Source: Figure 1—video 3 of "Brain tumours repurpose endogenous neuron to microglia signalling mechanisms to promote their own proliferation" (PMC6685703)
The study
The authors switch on human AKT1, a cancer-promoting gene, in scattered neural cells of living zebrafish larvae, and film how microglia, the brain's resident macrophages, behave around these pre-neoplastic cells, and what signals are involved.

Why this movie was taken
It is part of the basic description of microglia around AKT1 cells, here a close-up of a few isolated ones. The larvae are mpeg1:EGFP transgenics, so all macrophages including microglia are green. Red (tagRFP) marks neural cells expressing AKT1 from the neural-specific beta tubulin (NBT) promoter. There is no drug treatment, and no control cells are shown. Larvae were anaesthetised and mounted in agarose; the matching figure shows 5 days post-fertilisation. Single panel, spinning disk confocal with a 20x objective, one image stated every 2 min for about 3 h; the printed clock (h:min:s) runs from 0:00:00 to 2:58:42. Scale bar 5 µm.

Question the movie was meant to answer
How do the green cells behave over time in the presence of isolated AKT1-expressing cells, in position, shape and any relation to the red cells?

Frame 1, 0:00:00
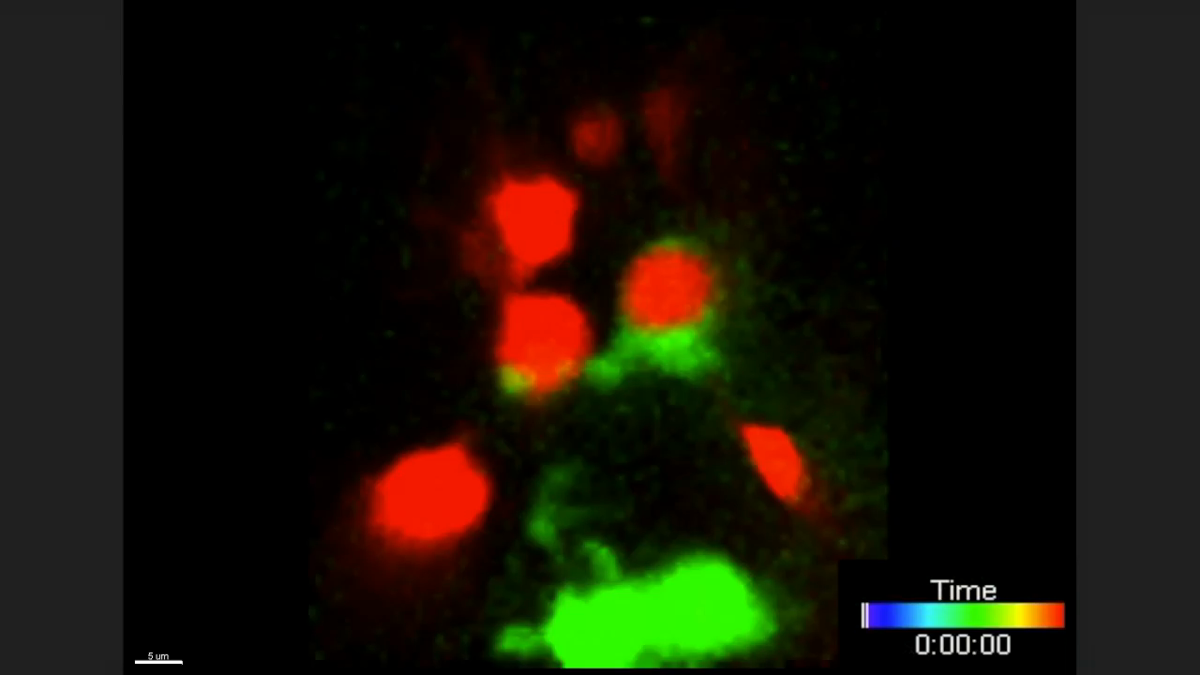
Microglia, the brain's resident macrophages, are being filmed beside scattered neural cells that express the oncogene AKT1. In zebrafish they colonise the brain during the first days of life. From other work, they survey it with fast actin filopodia and thicker branches that also hold microtubules, and engulf dying neurons (PMC9674339). The movie probes whether they treat living, pre-neoplastic cells as something to ignore, inspect, or eat. Because mpeg1 also marks peripheral macrophages, which can enter AKT1-expressing brains (PMC5821457), calling these cells microglia is an inference.

At the start, the tagRFP-marked AKT1 cells are mostly compact somata about 8–12 µm across, smooth in outline and without visible fragmentation, so nothing suggests they are dying. One microglial body, bright with mpeg1:EGFP, lies nearby. It is bulky, with faint processes reaching about 10 µm into the space between the AKT1 cells, so it looks more amoeboid than highly branched.

A dimmer EGFP-positive structure already wraps one AKT1 cell: a thick cup on one side continues as a faint rim round almost the whole edge, brightest at the pole opposite the cup. No such rim surrounds the large AKT1 cell. An arm from the cup reaches the neighbour, whose near edge carries small spots of overlapping signal. This is probably microglial contact, though overlap in depth could mimic it. No continuous bridge to the bright body is visible. A single frame cannot separate passing surveillance from sustained attachment or early engulfment.

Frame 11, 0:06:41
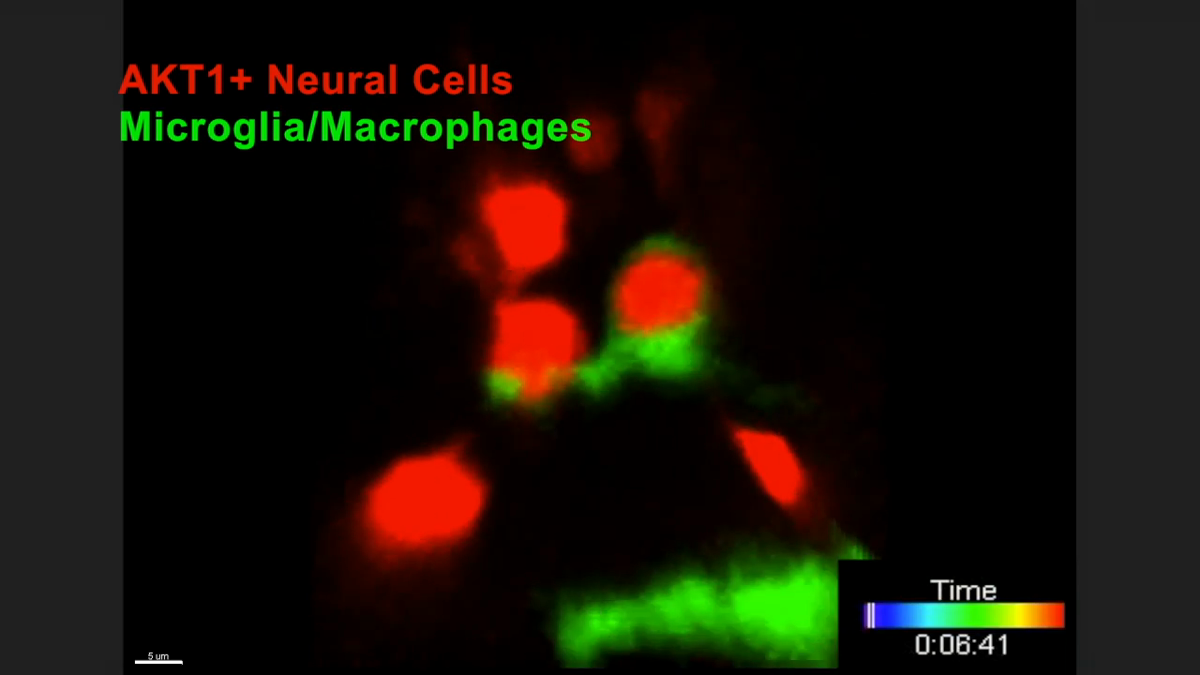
Two microglial behaviours now separate: one structure holds its contacts while the bright cell reshapes quickly. By 2:41 the bright microglia has gone from a bulky body to two adjoining lobes reaching past the spindle-shaped AKT1 cell's side of the field, and by 4:41 they form one long band. Its processes in the central gap are mostly gone by 2:41, and the last remnant disappears by 4:41. This probably reflects protrusion on one side and retraction on the other. The cup keeps its brightness, so overall EGFP dimming is unlikely, but the diffuse haze in the tissue also vanishes, so a focus shift could hide some faint processes.

The wrap stays on the same AKT1 cell throughout, its rim still running round nearly the whole edge, and its arm still reaches the neighbour's spotted edge. Staying put while the bright body moves favours a second microglia. A faint extension also appears from its side toward the spindle-shaped cell, despite the darker background, so it is probably a real process. The AKT1 cells keep their size and outline, so this looks like persistent contact, with no sign of engulfment so far.

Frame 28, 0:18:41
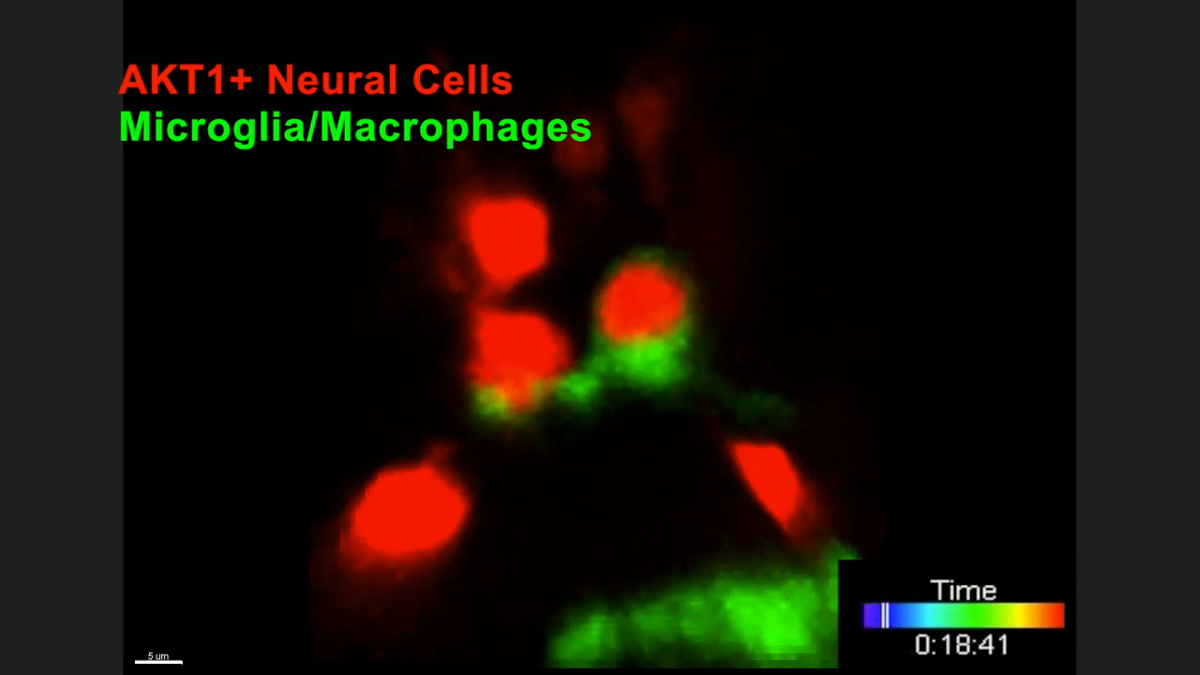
The cup-forming microglia holds its contacts while extending a clearer process, which fits sustained interaction better than a passing touch. For 12 more minutes it stays against the same AKT1 cell, with a thin EGFP-positive rim around nearly all of that cell's edge, and its arm still ends at the neighbour's spotted border. These cells shift together by a micron or two, so this is mostly tissue or sample drift rather than migration.

The side extension, patchy before, now reads as a thin stalk with a broader end, supporting a real process. It does not visibly touch the spindle-shaped AKT1 cell or clearly lengthen toward it, so targeting remains a guess.

The bright microglia has slowed: it remains a broad band, with only modest changes along its edge and no lasting new process toward the AKT1 cells. The wrapped cell remains round and about 8–9 µm across, with no shrinkage or fragmentation. Wrapping without destruction is therefore the best reading, although slow engulfment is not excluded.

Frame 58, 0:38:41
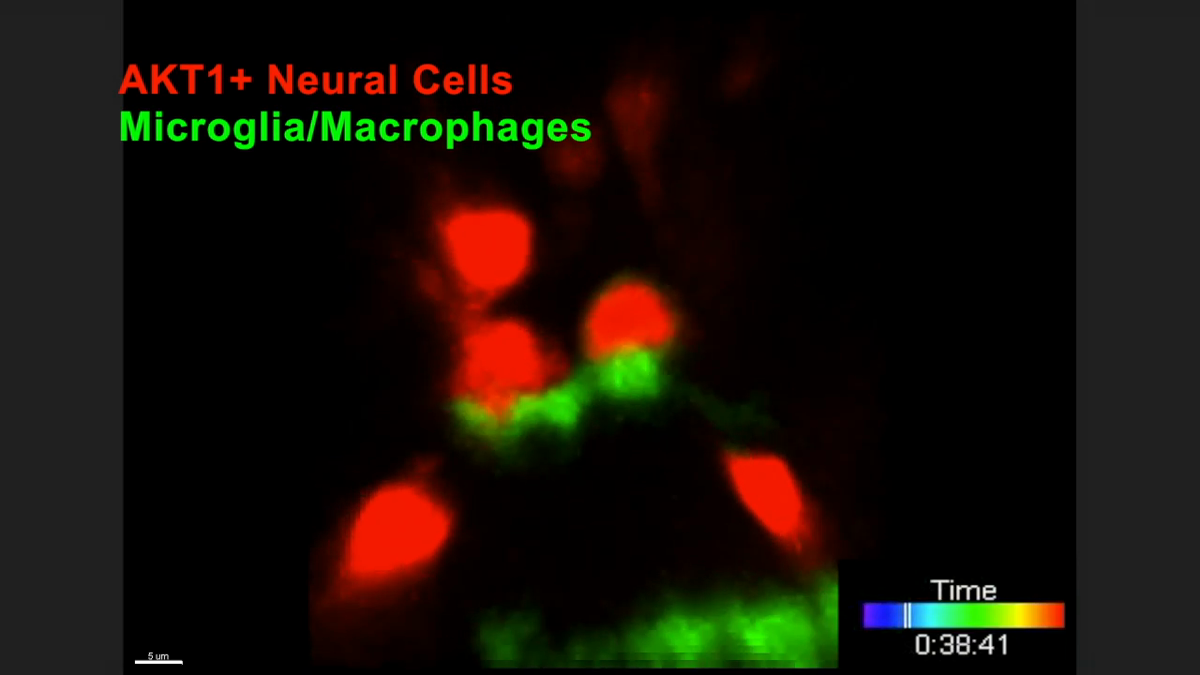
The cup-forming microglia is shifting its contact from one AKT1 cell toward the neighbour without letting go of either. Its arm starts as a narrow bridge with a separate bright swelling. From about 28 minutes the signal between that swelling and the neighbour's spotted edge fills in, and by 38:41 a thick, continuous band lies along that side of the neighbour. Meanwhile the cup narrows and the rim around the first cell thins, from nearly its whole edge at 24 minutes to under three-quarters by 36 minutes. Cytoplasm is probably flowing into the arm as it enlarges, although a slight focus change could also thin the rim.

The first AKT1 cell stays round and about 8–9 µm across as its wrapping recedes, which weakens the case for slow engulfment. The side process persists, its end now ragged and broader. From about 34 minutes a faint EGFP spot comes and goes on the near edge of the spindle-shaped cell, just below that end, so the microglia may be starting to touch a third AKT1 cell.

The bright microglia gains a faint extension at its far end from about 34 minutes, running along the field's edge rather than toward the AKT1 cells. The shared shift of all the cells is mostly drift.

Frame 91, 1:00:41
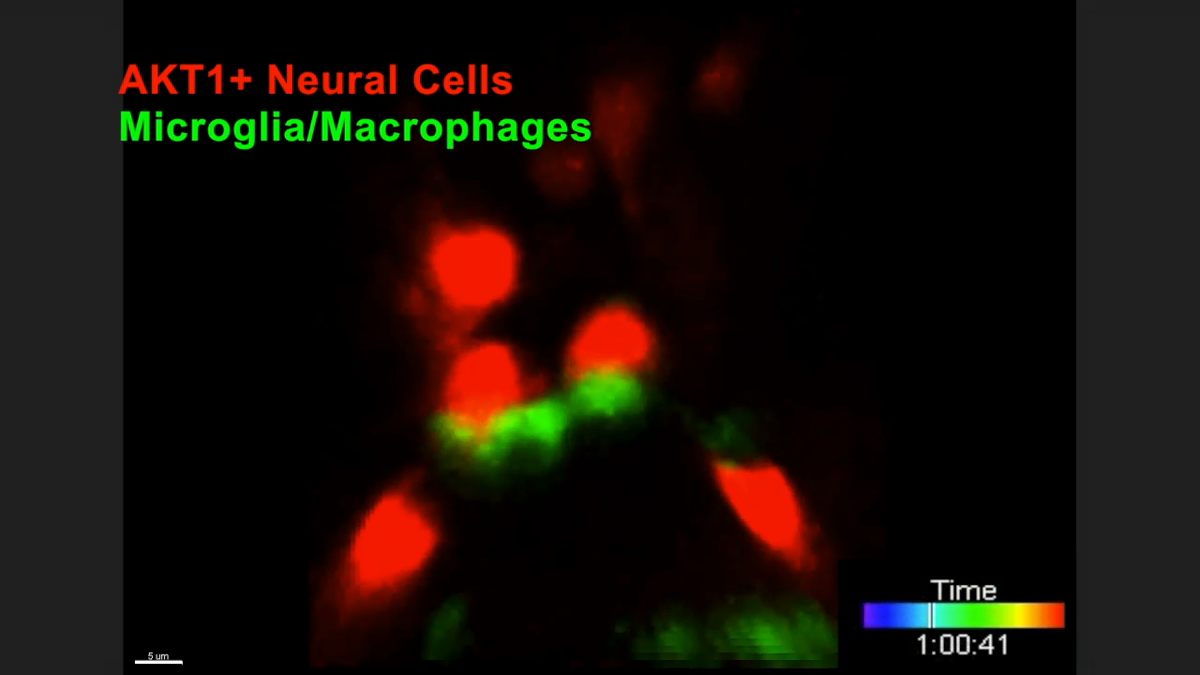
The cup-forming microglia finishes unwrapping the first AKT1 cell while it firms up contact with a third. The faint rim that circled the first cell fades until by 1:00:41 only the pad on one side remains, covering about a quarter to a third of its edge. That cell is still round and unbroken, so near-complete wrapping has been reversed without visible harm.

At the spindle-shaped cell, the EGFP spot on the near edge is persistent by about 52 minutes and brightens to 1:00:41, as the broad end of the side process closes most of the gap above it. The stalk behind thins until it is hard to follow. This strengthens the idea of targeted probing, though overlap in depth could mimic contact and the attracting cue is unknown.

The pads on the first cell and its neighbour are joined by a bridge. Both cells look slightly smaller, but so does an AKT1 cell with no visible microglial contact, so a focus shift is likelier than engulfment; neither fragments.

The bright microglia's band dims and breaks up, leaving a separate patch from about 52 minutes. Retraction is possible, but all the cells have drifted about 2 µm toward that border, carrying part of it out of view.

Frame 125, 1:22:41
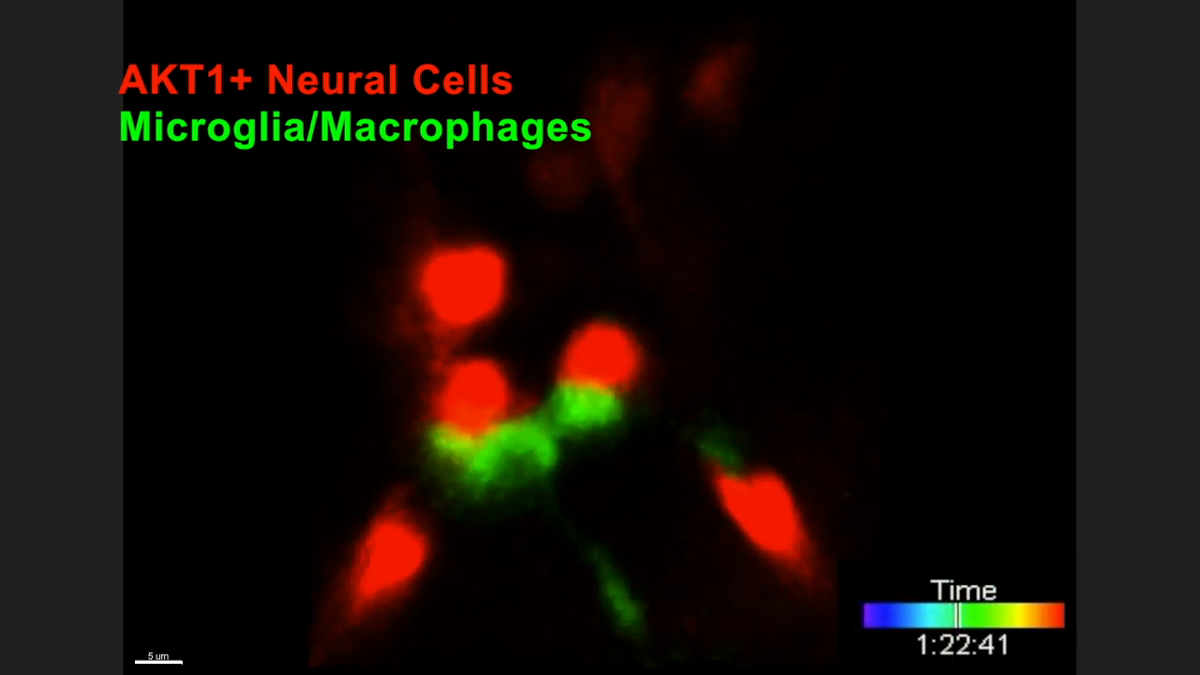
The two microglial structures become linked, apparently through processes growing from both sides. The microglia at the field's edge raises a projection into the central gap at about 1:04. Its band then fades and is gone by 1:22:41, a loss too large for the roughly 1–2 µm of drift, so it has probably retracted or moved in depth. A faint patch flickers in the gap at 1:16:41, the contact-holding microglia puts out a short spur by 1:18:41, and from 1:20:41 a thin, beaded strand crosses to the elongated EGFP patch left by the projection, reading as continuous at 1:22:41 and spanning about 18 µm. This may be microglia–microglia contact, but it could also be one long process coming into focus, and it reopens the possibility of a single cell.

The AKT1 contacts persist. The pad beneath the neighbour rounds into a bright arc around a dimmer centre, possibly a vacuole, with no clear tagRFP inside to suggest ingestion. The process end still abuts the spindle-shaped cell, supporting sustained contact, and no AKT1 cell fragments.

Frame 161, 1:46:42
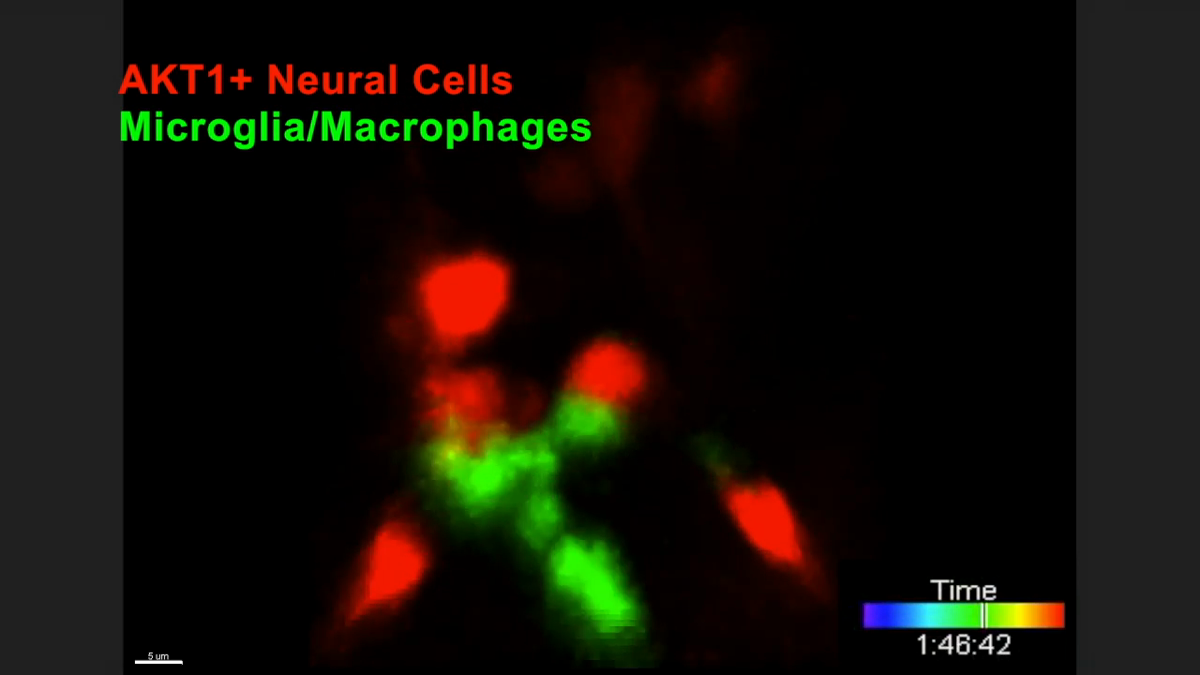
The link between the two microglial structures becomes a stable, thick process, and a bright cell body then moves up along it. The strand turns into a continuous cord in one step, between 1:22:41 and 1:24:41. EGFP haze rises across the field at that moment, so part of the thickening is probably focus or detection, but the cord persists for about 18 minutes after the haze settles. Between 1:42:42 and 1:46:42 a bright mass about 7 µm wide appears at its outer end, first at the field's edge. This is probably the microglia from the field's edge returning soma-first along its extended process, although rising into focus could contribute. The EGFP cannot show whether the two cells' membranes touch or whether this is one cell.

The neighbour AKT1 cell, sitting on the thickest pad, now loses its smooth outline. From about 1:30 its tagRFP falls by at least a quarter and turns patchy, and its lower side intermingles with EGFP, while the first and large AKT1 cells stay bright. A global focus shift is therefore unlikely. A second, dim tagRFP profile about 3–4 µm wide becomes distinct beside it, toward the first cell. It could be a bleb or fragment of the neighbour, or part of another dim cell; EGFP does not enclose it. Early engulfment or death is possible, but so is sinking in depth.

The first cell remains round and in contact. Contact with the spindle-shaped cell weakens to a trace by about 1:44. The pad's dim centre has filled in, weakening the vacuole idea.

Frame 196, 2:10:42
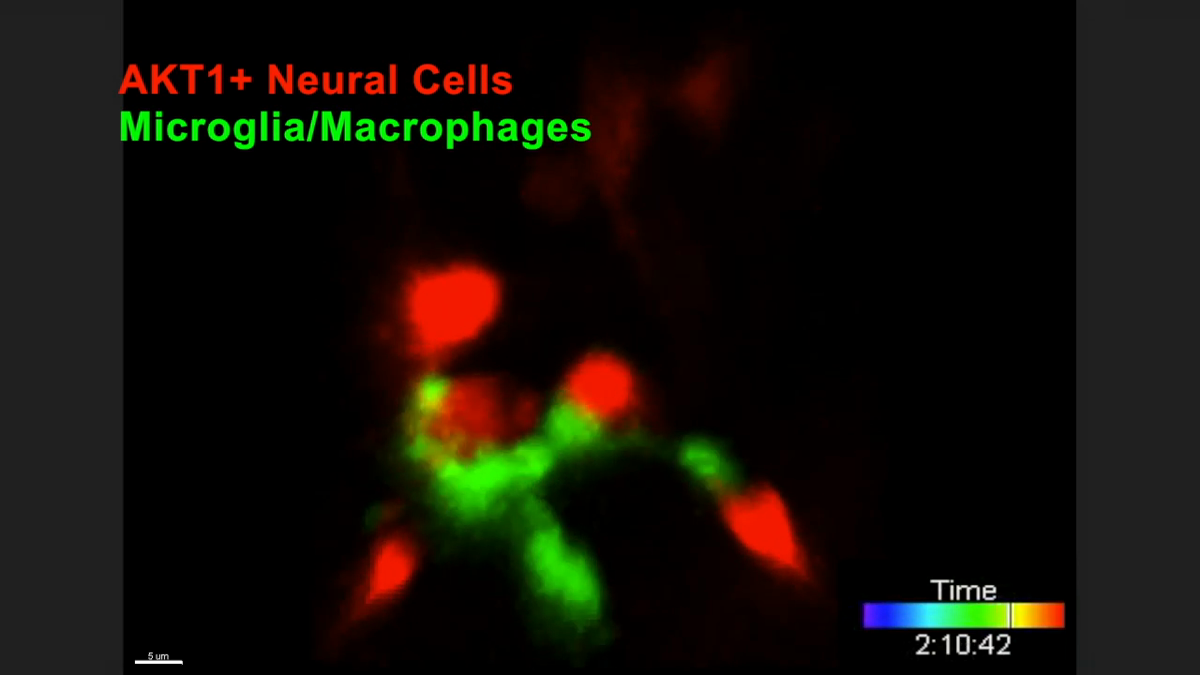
The contact-holding microglia deepens its hold on the neighbour AKT1 cell and visibly joins its three contacts. From 1:50 EGFP climbs the neighbour's outer flank, patchily at first, and by 2:10:42 it forms a U-shaped cup with a bright tip. This is probably actin-driven wrapping, and it resembles a phagocytic cup, but the far side stays open. The neighbour's tagRFP remains dim, yet its main outline is rounder. The small, dim tagRFP lobe persists beside it inside the open side of the cup, still almost free of EGFP; it could be a bleb, a fragment or another cell, so damage to the neighbour and slow engulfment both remain possible.

A thin strand toward the spindle-shaped AKT1 cell reappears by about 1:54. By 2:10:42 it arches continuously from the first cell's pad to a brighter, swollen end with a dim centre. This supports one microglia touching all three cells, with cytoplasm probably moving into the tip. The dim centre could be a vacuole, but shows no clear tagRFP cargo. Faint EGFP flecks also come and go at the tip of the lower AKT1 cell, probably brief probing.

The arriving bright body slows to a creep, moving only about 2 µm closer in 20 minutes. It stays elongated and joined by a dimmer neck, so its approach has not become visible fusion or a new AKT1 contact.

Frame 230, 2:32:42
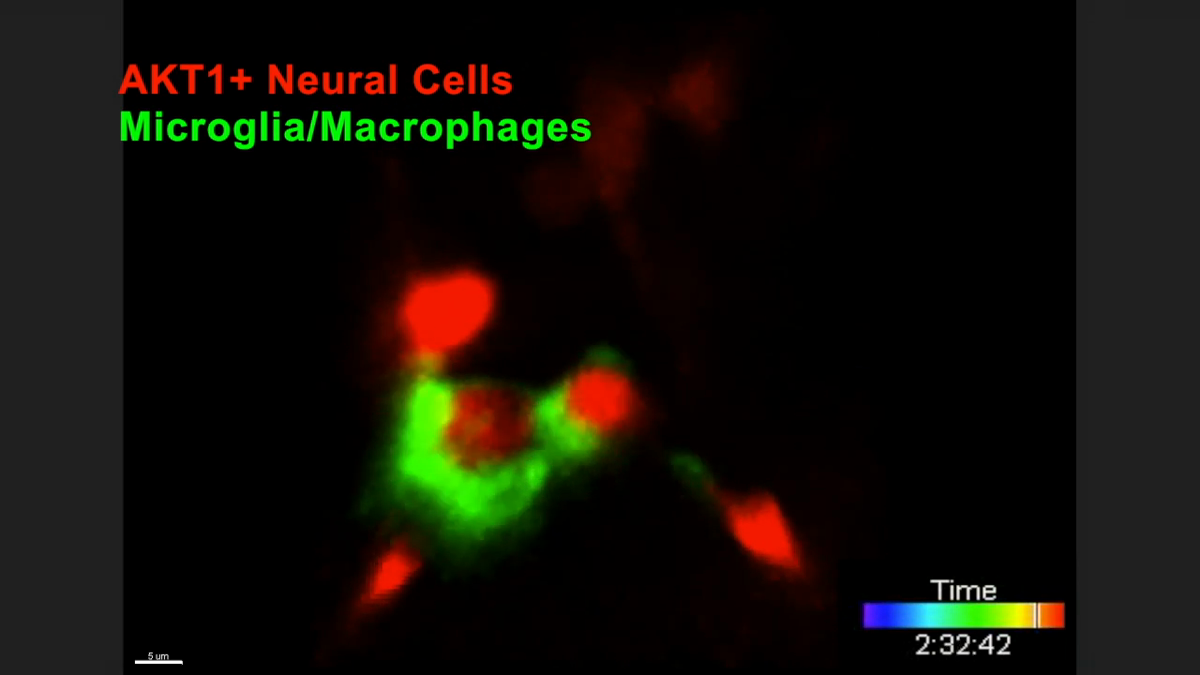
The separate bright microglial body is drawn into the mass holding the AKT1 cells. It keeps its elongated form until 2:22:42, shortens against the mass by 2:24:42, and is no longer distinct by 2:26:42, while the cup around the neighbour AKT1 cell thickens and brightens. Total EGFP in view stays almost constant through these four minutes, so the body has joined the mass rather than left focus. Such rapid redistribution fits a soma moving along its own process, perhaps by actomyosin contraction. This weakens the earlier preference for two microglia, although close apposition or fusion of two cells would look similar.

The cup now surrounds most of the neighbour, with a faint rim across its formerly open side. The neighbour stays round, about 8 µm across and dim, and the small tagRFP lobe beside it is no longer separate as EGFP closes over its place. Near-complete wrapping is clear but ingestion is not.

The strand to the spindle-shaped AKT1 cell thickens briefly at 2:16, then breaks up by 2:20, leaving a bright remnant 2–3 µm from that cell's body: probably partial retraction. Meanwhile, the cup's tip reaches the large AKT1 cell beyond the neighbour, and a small cap appears on the first cell's far side, suggesting contacts are being redistributed.

